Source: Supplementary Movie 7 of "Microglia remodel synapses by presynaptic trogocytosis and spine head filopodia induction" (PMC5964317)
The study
The authors examine how microglia interact with synapses in the developing mouse hippocampus, using fixed tissue, correlative light and electron microscopy, and time-lapse light sheet imaging of organotypic hippocampal slice cultures.

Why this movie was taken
It is part of the live imaging of microglia and the postsynaptic side of synapses. Slices come from Thy1::EGFP; Cx3cr1::CreER; RC::LSL-tdTomato mice, cut at P4 and imaged after 10-19 days in culture, in CA1 stratum radiatum. Green is cytoplasmic EGFP in sparse excitatory neurons, showing dendrite and spines; red is cytoplasmic tdTomato in microglia. No other treatment is stated. Single panel, close-up of a stretch of green dendrite. The two colours were recorded simultaneously, and z-planes were projected for the analysis. Two-colour sessions used one frame every 45-60 s; the exact interval of this clip is not given, and no clock or scale bar is seen in the first and last frames. Original pixel size was 130 nm, but the clip appears enlarged.

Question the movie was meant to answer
Does the shape of the dendrite or its protrusions change over time, and how does any change relate to the position of microglial processes?

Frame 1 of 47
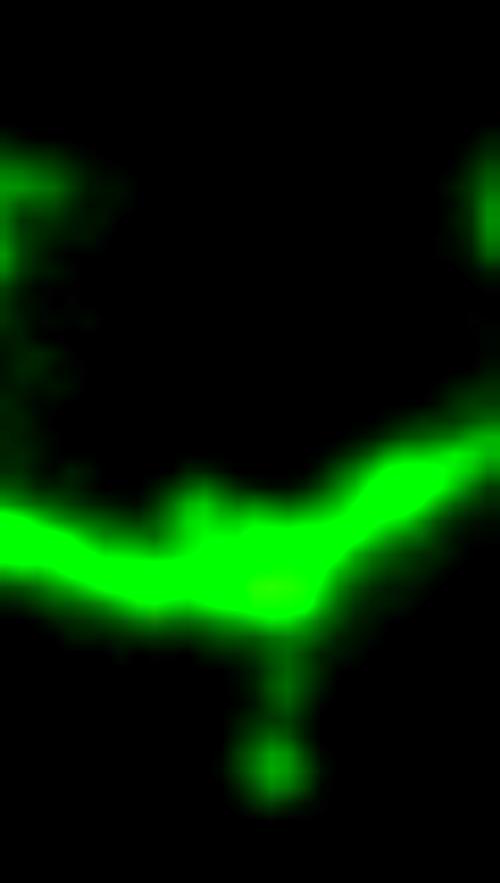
A CA1 excitatory neuron is carrying one of its dendrites through stratum radiatum, where Schaffer collateral axons from CA3 make most of their synapses. Spines are the postsynaptic half of those contacts: an actin-filled head, usually bearing the receptors, joined to the shaft by a thin neck. In young circuits, actin turnover lets protrusions extend, retract and change shape within minutes. Microglia share this neuropil and continually sweep fine, motile processes through it; other work has implicated them in removing synapses and in promoting new protrusions. The experiment asks whether dendrite shape changes when such a process arrives, and in which direction.

At the start the dendrite is continuous and smooth, with no beading to suggest injury. It bears one mature-looking, mushroom-like spine, whose round EGFP-filled head sits on a long, dim neck, dim because it holds little cytoplasm. On the opposite side a low bump could be a stubby spine, a nascent protrusion or a spine pointing along the viewing axis. Other EGFP-filled neurites or spines lie nearby. No microglial process is evident by tdTomato; the faint trace over the shaft near the spine base may only be bleed-through from bright EGFP. This therefore looks like a baseline before any clear contact.

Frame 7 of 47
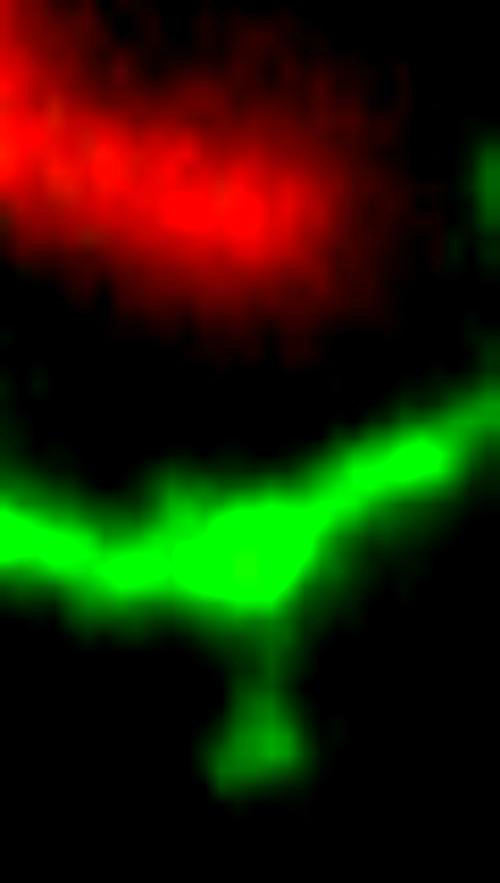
A microglial process has entered the neuropil beside the dendrite, on the flank bearing the low bump and away from the mushroom spine. tdTomato first appears as a trace near the neighbouring EGFP-filled neurite around frame 4, spreads as a dim, ragged front by frame 5, then becomes broad and bright by frame 7. Because tdTomato fills the cytoplasm, this sequence suggests a thin, actin-driven exploratory tip followed by thicker process volume, although the process could also be moving into the projected planes from another depth. If the usual 45-60 s interval applies, the advance took only a few minutes, fast enough for ordinary surveillance.

A dark gap still separates microglia from shaft, so there is no resolved contact. The dendrite sends nothing toward the process, and the bump stays low. The spine head already flared slightly before the microglia arrived, but from frame 5 it also leans out a short lobe to one side. That lobe lies across the shaft from the process, so intrinsic actin motility is the likeliest source, although its onset coincides with the arrival.

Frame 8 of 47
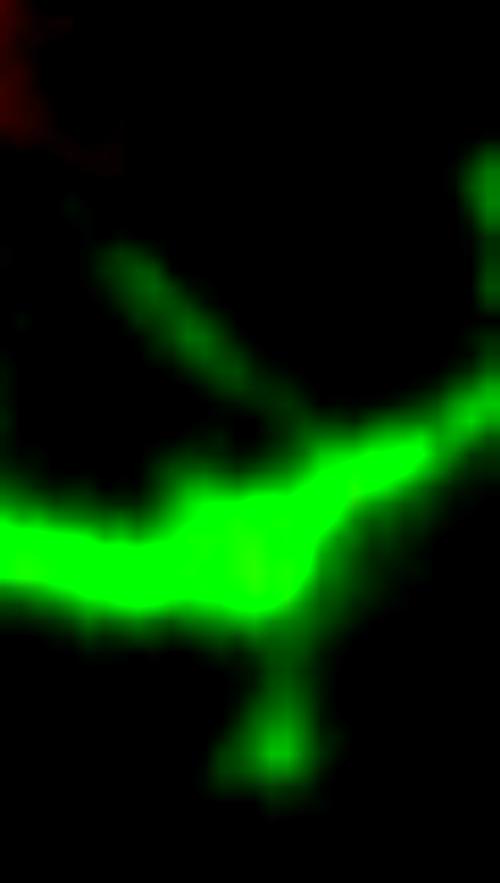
The dendrite has put out a filopodium just as the microglial process withdrew. tdTomato has almost vanished from the neuropil here, leaving a faint remnant near where the process came in. A slender, headless EGFP-filled protrusion, roughly one and a half times as long as the mushroom spine, now runs into the territory the microglia occupied, with its tip toward the retreating process. It springs from the shaft nearly opposite the mushroom spine, not from the low bump. The gap its base crosses was empty in frame 7, so microglial signal was not simply hiding it there, though it could have swung in from another depth.

Filopodia normally grow by actin polymerisation, and one frame interval is fast but plausible, since hippocampal filopodia can grow or retract within a minute [PMC5476769]. In developing cortex, microglial contact triggers local dendritic calcium rises and filopodium formation, typically within minutes [PMC5007295]. A similar signal could act here, or the withdrawing process could have pulled adherent membrane outward. Neither contact nor pulling is resolved, and spontaneous outgrowth remains possible. The mushroom spine persists, its head still lobed to one side, so the visit ended without visible spine loss.

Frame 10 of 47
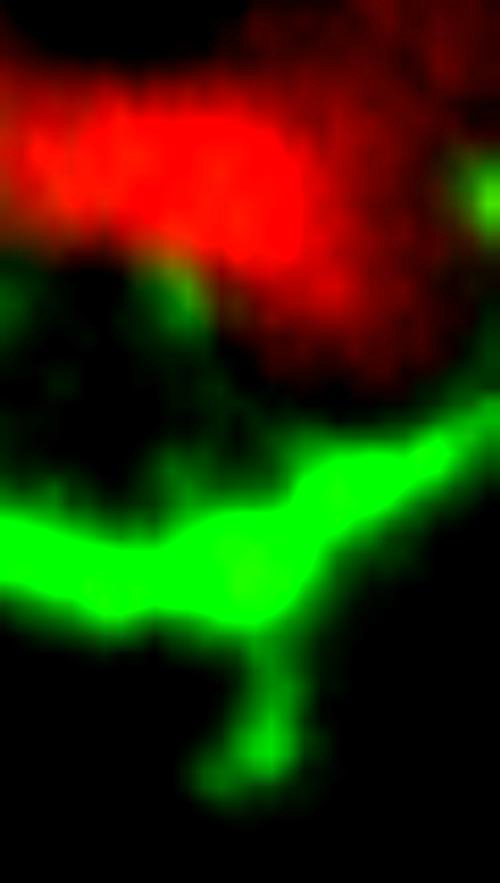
The microglial process has come back and now meets an EGFP-filled protrusion, so its withdrawal at frame 8 was only a brief pause or a shift in depth, not the end of the visit. tdTomato returns as a dim, ragged front at frame 9, then becomes bright and broad, consistent with cytoplasm filling the process behind its exploratory edge.

The filopodium collapsed quickly: by frame 9 only a faint stub remains at its base, so it retracted or swung out of the projected planes. At frame 10 a compact EGFP patch abuts the microglial edge, joined to the same base by at most a faint, thin trace. It is probably the head of the regrown protrusion on a very thin stalk; the slight overlap could be true contact or stacking in depth, and does not show engulfment.

The mushroom spine persists and keeps the side lobe on its head that it has carried since frame 5, now more distinct. The lobe points away from the microglia, which favours sustained intrinsic actin remodelling over direct pulling.

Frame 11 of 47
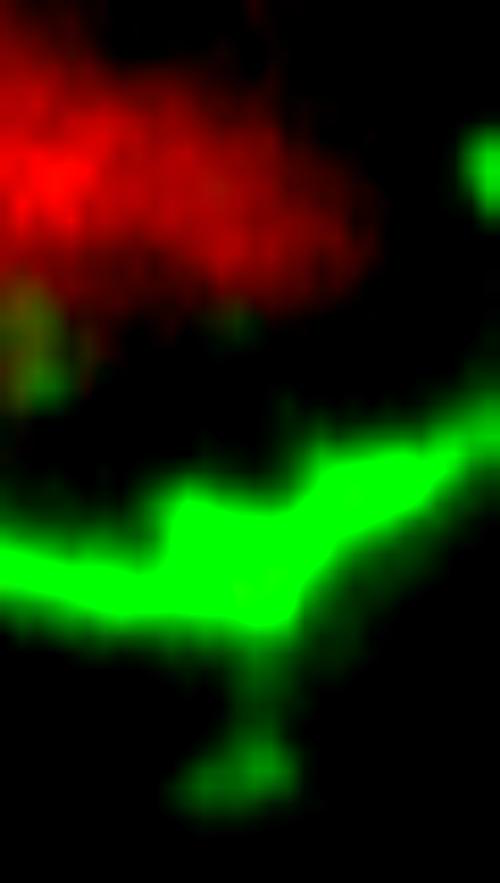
The microglial process is thinning and drawing back, while the dendrite's low bump thickens on the flank facing it. tdTomato remains next to the dendrite but is dimmer and its edge lies farther off, so either cytoplasm has left this part of the process or it has shifted in depth. The bump has become a blunt, EGFP-filled shoulder where frame 10 showed only haze, probably as actin pushes the membrane out or as this stretch moves into the projected planes. It stops well short of the microglia and stands apart from the filopodium's base, so it is neither in direct contact nor simply that protrusion falling back into the shaft.

The bright EGFP patch that abutted the microglia has faded to a spot still on the microglial edge, while a small peak remains on the shaft at the filopodium's base, with no resolved stalk between them. This fits the same protrusion thinning or dipping out of the projected planes, although another neurite could give the same spot. The fading does not show engulfment, because no distinct EGFP inclusion lies inside the process.

The mushroom spine persists, with a flatter, dimmer head drawn out to one side.

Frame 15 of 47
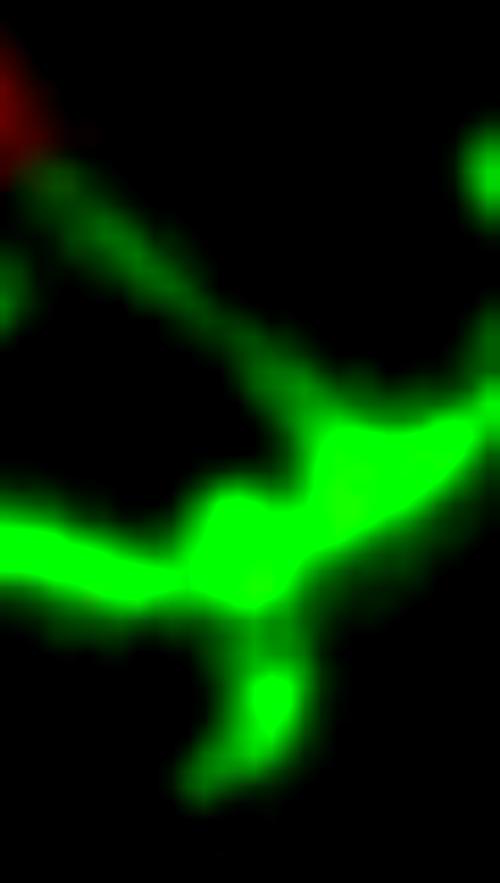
The dendrite's protrusion lengthens as the microglial process withdraws, at the end of two rounds of advance and retreat. The microglia surges at frame 12, shrinks back at frame 13, returns at frame 14 and almost vanishes at frame 15. Over the same frames a faint stalk rises from the filopodium's earlier base at frame 12, and its outer part brightens at frame 13. At frame 14 a compact, bright EGFP head abuts the microglial edge on a dim stalk; by frame 15 it has become a slender filopodium, about twice as long as the mushroom spine, whose tip reaches the remaining tdTomato. The patch at frame 10 was therefore probably this protrusion's head.

As at frame 8, elongation coincides with microglial retreat. The head's cytoplasm may be spreading into the new length, either because the microglia pulls on adherent membrane or because contact triggers actin-driven outgrowth. Spontaneous growth or a tilt into the projected planes remains possible, and no EGFP is seen inside the microglia.

At frame 14 only, a dim tdTomato haze also lies over a farther stretch of shaft and on the mushroom spine's side, perhaps another branch at a different depth. That spine's side lobe points that way but was there long before the haze; by frame 15 the head is more elongated and bent than in the earlier visits.

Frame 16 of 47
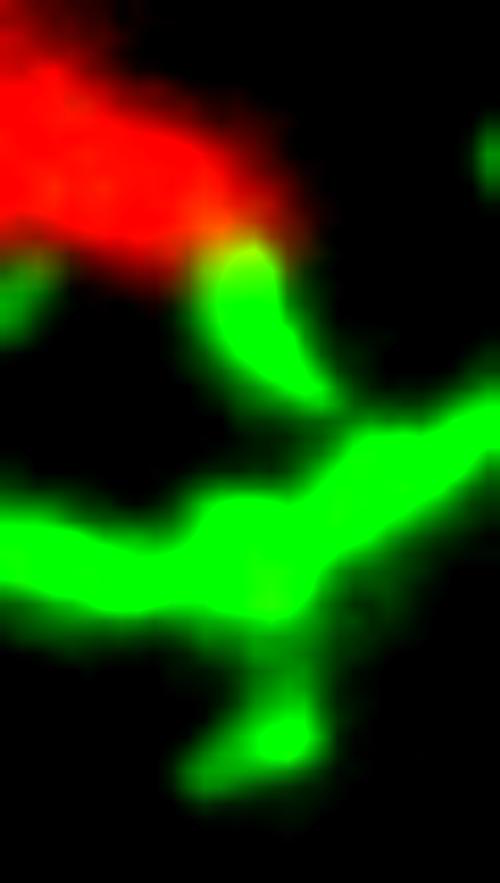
The microglial process has surged back toward the dendrite, and the protrusion it meets has changed from a long, thin filopodium into a short, EGFP-rich club. tdTomato is broad and bright again, and the club's tip still lies at its edge, with a narrow overlap. Because the tip stays with the microglial front during both retreat and advance, adhesion between the two now seems more likely, with slack returning as the microglia approaches. Contact-triggered actin contraction or a tilt in depth could also shorten the protrusion.

The dendritic shoulder at its base has flattened as the outer end brightened, so cytoplasm has probably moved outward into the head, though more of the head may also have come into the projected planes. Only a thin, dim bridge meets the shaft, consistent with a narrow neck rather than severing. The overlap does not show engulfment, since most of the head lies outside the microglia.

The mushroom spine persists, its head still bent sideways.

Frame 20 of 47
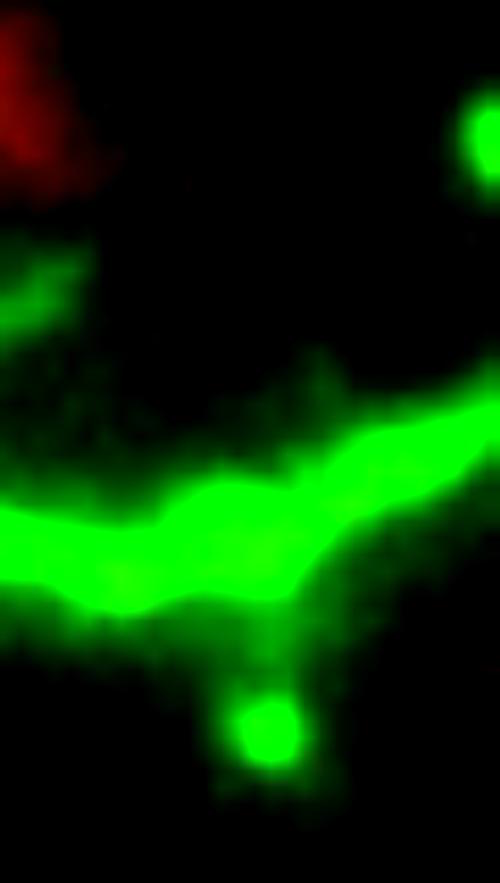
The dendrite has taken back the protrusion that met the microglia, and the microglial process has then left. The EGFP-rich club had already shrunk to a dim tip by frame 17, as the process spread wider over it. At frame 18 a dim, wider-based stub joins the shaft, at frame 19 a thin strand points to the ragged microglial edge, and now only a faint nub remains as tdTomato retreats. Since the club emptied before the process left, and EGFP then sat at the base, its cytoplasm probably drained into the shaft as actin disassembled, although a tilt out of the projected planes could look similar.

No distinct EGFP inclusion follows the process outward, so engulfment is not shown; a small or quickly quenched fragment could be missed. This retreat drew out no long filopodium, so any adhesion I favoured at frame 16 was transient or released.

At frame 18 the microglia also shows as a dim veil across a farther stretch of shaft, reaching the mushroom spine's side; thin branches above or below the dendrite, or out-of-focus process, could produce it. The spine's side lobe was longest at frames 17-18, beginning before this veil, and the head rounded up at frame 19 once the veil had gone. Intrinsic actin remodelling still seems likelier, but microglia were not confined to the other flank.

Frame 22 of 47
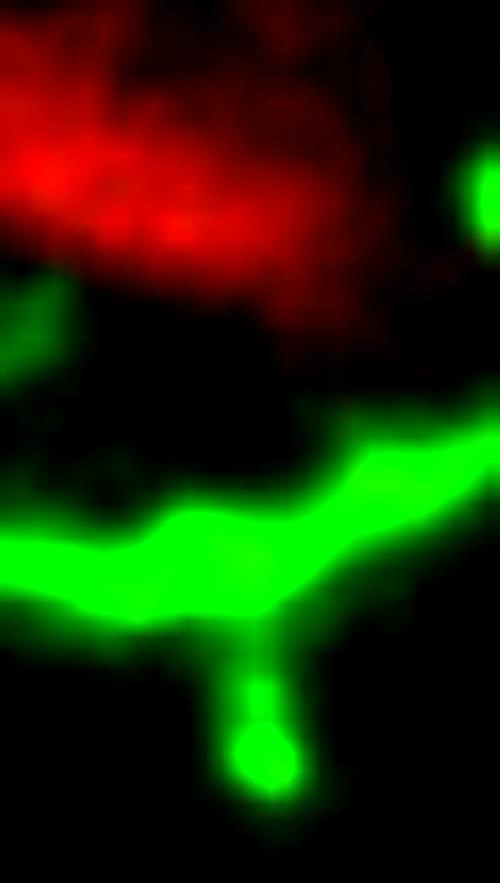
The microglial process has returned for another visit, while the dendrite's earlier protrusion stays retracted. At frame 21 tdTomato shows a slim, dim extension past the neighbouring EGFP-filled neurite; one frame later the process is broad and bright, with a ragged edge facing the site of the lost protrusion. This repeats the earlier sequence of thin probe then bulk, so cytoplasm probably flowed in behind an actin-driven tip, although a shift in depth could add to so abrupt a gain.

A dark gap still separates microglia from shaft. The residual nub has faded into a low, hazy shoulder and no new filopodium has formed, so microglial proximity alone is not enough to produce outgrowth at once. No EGFP inclusion is resolved inside the process.

The mushroom spine's neck now holds more EGFP near its round head, probably through local widening or cytoplasm entering from the head or shaft, or a tilt into better focus. Lying on the far side of the shaft, it again looks intrinsically motile.

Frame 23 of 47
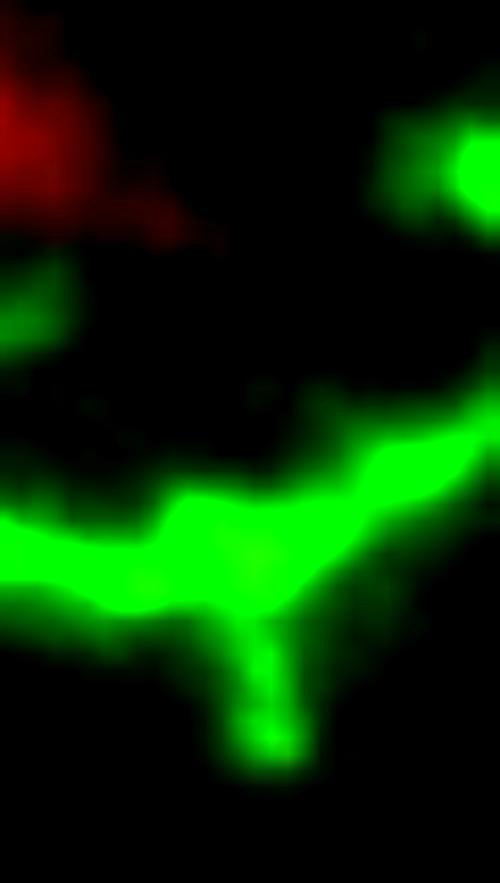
The microglial process has abruptly pulled back, ending this visit after about two frames without any resolved contact with the shaft. The broad tdTomato front has collapsed to a dimmer mass near where the process entered, trailing a thin, tapering strand along its former path. This suggests that the bulk cytoplasm drained first and left a fine tip still to retract, although a shift in depth could exaggerate so fast a loss.

Unlike at frames 8 and 15, the dendrite sends no filopodium after the retreating process, and its shoulder stays low. Retreat alone is therefore not enough to draw out a protrusion; earlier tip contact or adhesion may have been needed. Beyond the vacated space, the other EGFP-filled profile gains a dim lobe on its near side, perhaps outgrowth or a focus change.

The mushroom spine's EGFP is now spread more evenly between a smaller, flatter head and a brighter neck, probably as cytoplasm redistributes during intrinsic actin remodelling, or because the spine has tilted.

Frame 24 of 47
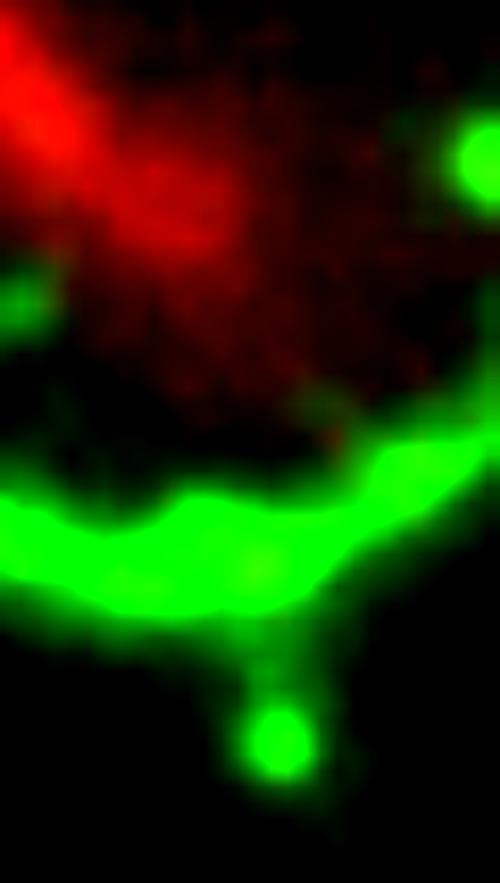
The microglial process has re-extended within one frame, so the retreat I took at frame 23 for the end of the visit was only a brief pause or a shift in depth. tdTomato is bright where the process enters, with a dimmer lobe ahead and a faint, patchy veil reaching the shaft. This gradient suggests a cytoplasm-rich trunk behind thin, actin-driven exploratory extensions, although out-of-focus light could contribute to the veil.

Where the veil meets the dendrite, a small tdTomato spot lies between the shaft and a faint EGFP nub, at the place that was a hazy shoulder before. This could be a fine tip touching a nascent or residual protrusion, but the signals are too weak to establish contact, and the nub's apparent separation does not show severing or engulfment.

The mushroom spine has a round, bright head and dim neck again, so its frame 23 shape was reversible, through cytoplasmic redistribution or tilt. The lobe on the distant EGFP profile has largely faded, which weakens the idea of sustained outgrowth there.

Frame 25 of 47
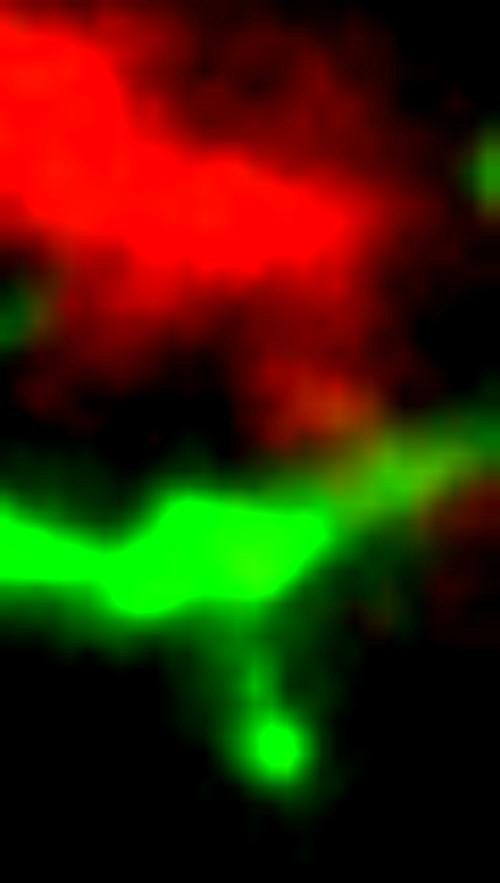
The microglial process has surged forward, and its thick trunk now reaches the dendrite for the first time; the earlier overlaps with the shaft were only dim veils. tdTomato sends a side branch down to the faint EGFP nub, at the site where the long filopodium stood, and the two signals overlap. The trunk has filled along the path of frame 24's veil, which supports reading that veil as a thin exploratory extension. Dim tdTomato also appears across the shaft, so microglial branches may pass over or under the dendrite. The overlap makes contact plausible, but it could be stacking in depth.

Beside this overlap, the shaft has dimmed and narrowed sharply. The microglia may be pushing that segment out of the projected planes, or the tissue may have shifted in depth, since both neighbouring EGFP profiles dim too. A faint EGFP bridge remains, so this does not show severing or engulfment.

The mushroom spine keeps its head, slightly smaller on a thinner neck, within its earlier range. No new filopodium is resolved.

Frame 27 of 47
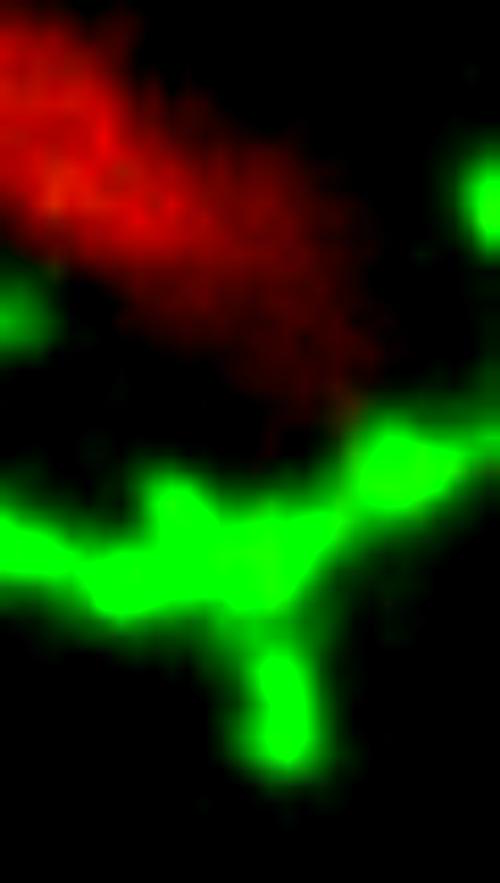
The microglial process is draining out of the space beside the dendrite, and the shaft segment it overlapped has recovered. At frame 26 tdTomato turned patchy and a dim haze lay across the shaft as far as the spine's base; it then faded to a dim, tapering wedge whose tip still points at the segment. EGFP there, still thin at frame 26, returns as a thick, continuous swelling, so frame 25's narrowing was reversible and nothing was severed. Because the spine and the farther shaft were also dim at frame 26 and brighten together, a shift back into the projected planes probably explains much of this, though release from microglial pressure could contribute.

On the flank facing the microglia, the low bump has sharpened over both frames into a short, blunt knob, probably a stubby spine or actin-driven nascent protrusion. A dark gap separates it from the microglia, so local contact is not resolved.

The mushroom spine now has a thick, EGFP-rich neck merging with its head. This may be cytoplasmic redistribution or tilt, and the spine has survived a visit that overlapped its own base.

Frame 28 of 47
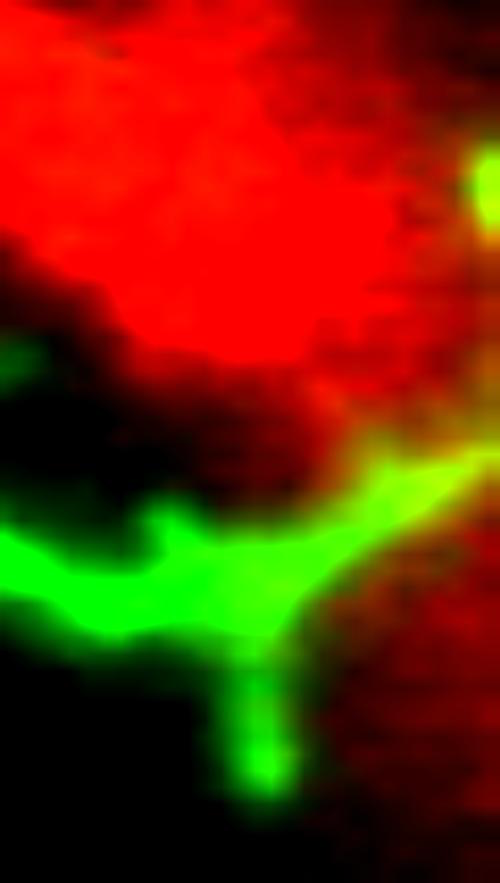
The microglial process has returned in one frame as its largest mass so far, so the draining at frame 27 was another brief pause or depth shift. tdTomato is now dense throughout the entry space, too much for a thin tip alone; probably a thick trunk, or even part of the cell body, has moved into the projected planes. A dimmer veil crosses the shaft beyond the spine's base and spreads on its far side, more strongly than the hazes of frames 14 and 18 and on the opposite side of the mushroom spine from them. The microglia may be wrapping over or under the dendrite, but out-of-focus light from so bright a mass could produce much of the veil, and the overlap does not establish contact.

Under the veil, the shaft's swelling has slimmed into a continuous, tapering segment, as it did more sharply at frame 25, through either pressure or a depth shift. The knob persists across a dark gap, slightly smaller, and sends out no filopodium. The mushroom spine remains outside the dense mass, with a smaller head and dimmer neck, within its earlier range.

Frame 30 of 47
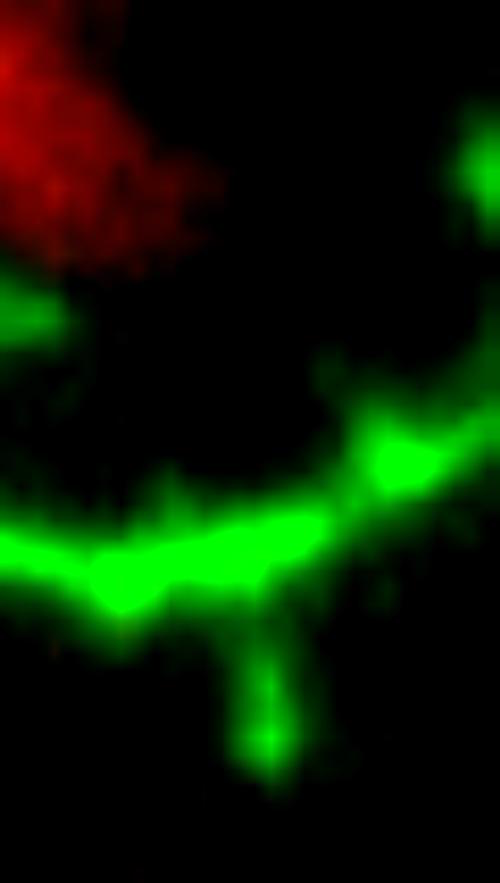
The microglial process has withdrawn in two steps, uncovering the shaft first and then emptying the space beside it. At frame 29 the veil over and beyond the shaft is gone while the main mass is still dense, so that veil was probably not just glare from this mass, as I suggested at frame 28; thin microglial branches or cytoplasm at another depth fit better. One frame later only a dim, ragged wedge of tdTomato remains at the entry site, through rapid retraction, a depth shift, or both.

The formerly veiled shaft segment regains its EGFP-rich swelling at frame 29, with microglia still alongside, so full retreat is not needed for recovery. The knob also grows slightly then, but fades to a low, thin spike once the microglia leaves. A faint EGFP spur rises from the swelling into the vacated space, too weak to call a filopodium.

The mushroom spine persists with a narrower head and EGFP-filled neck. No EGFP inclusion is visible in the remaining process, so engulfment is not shown.

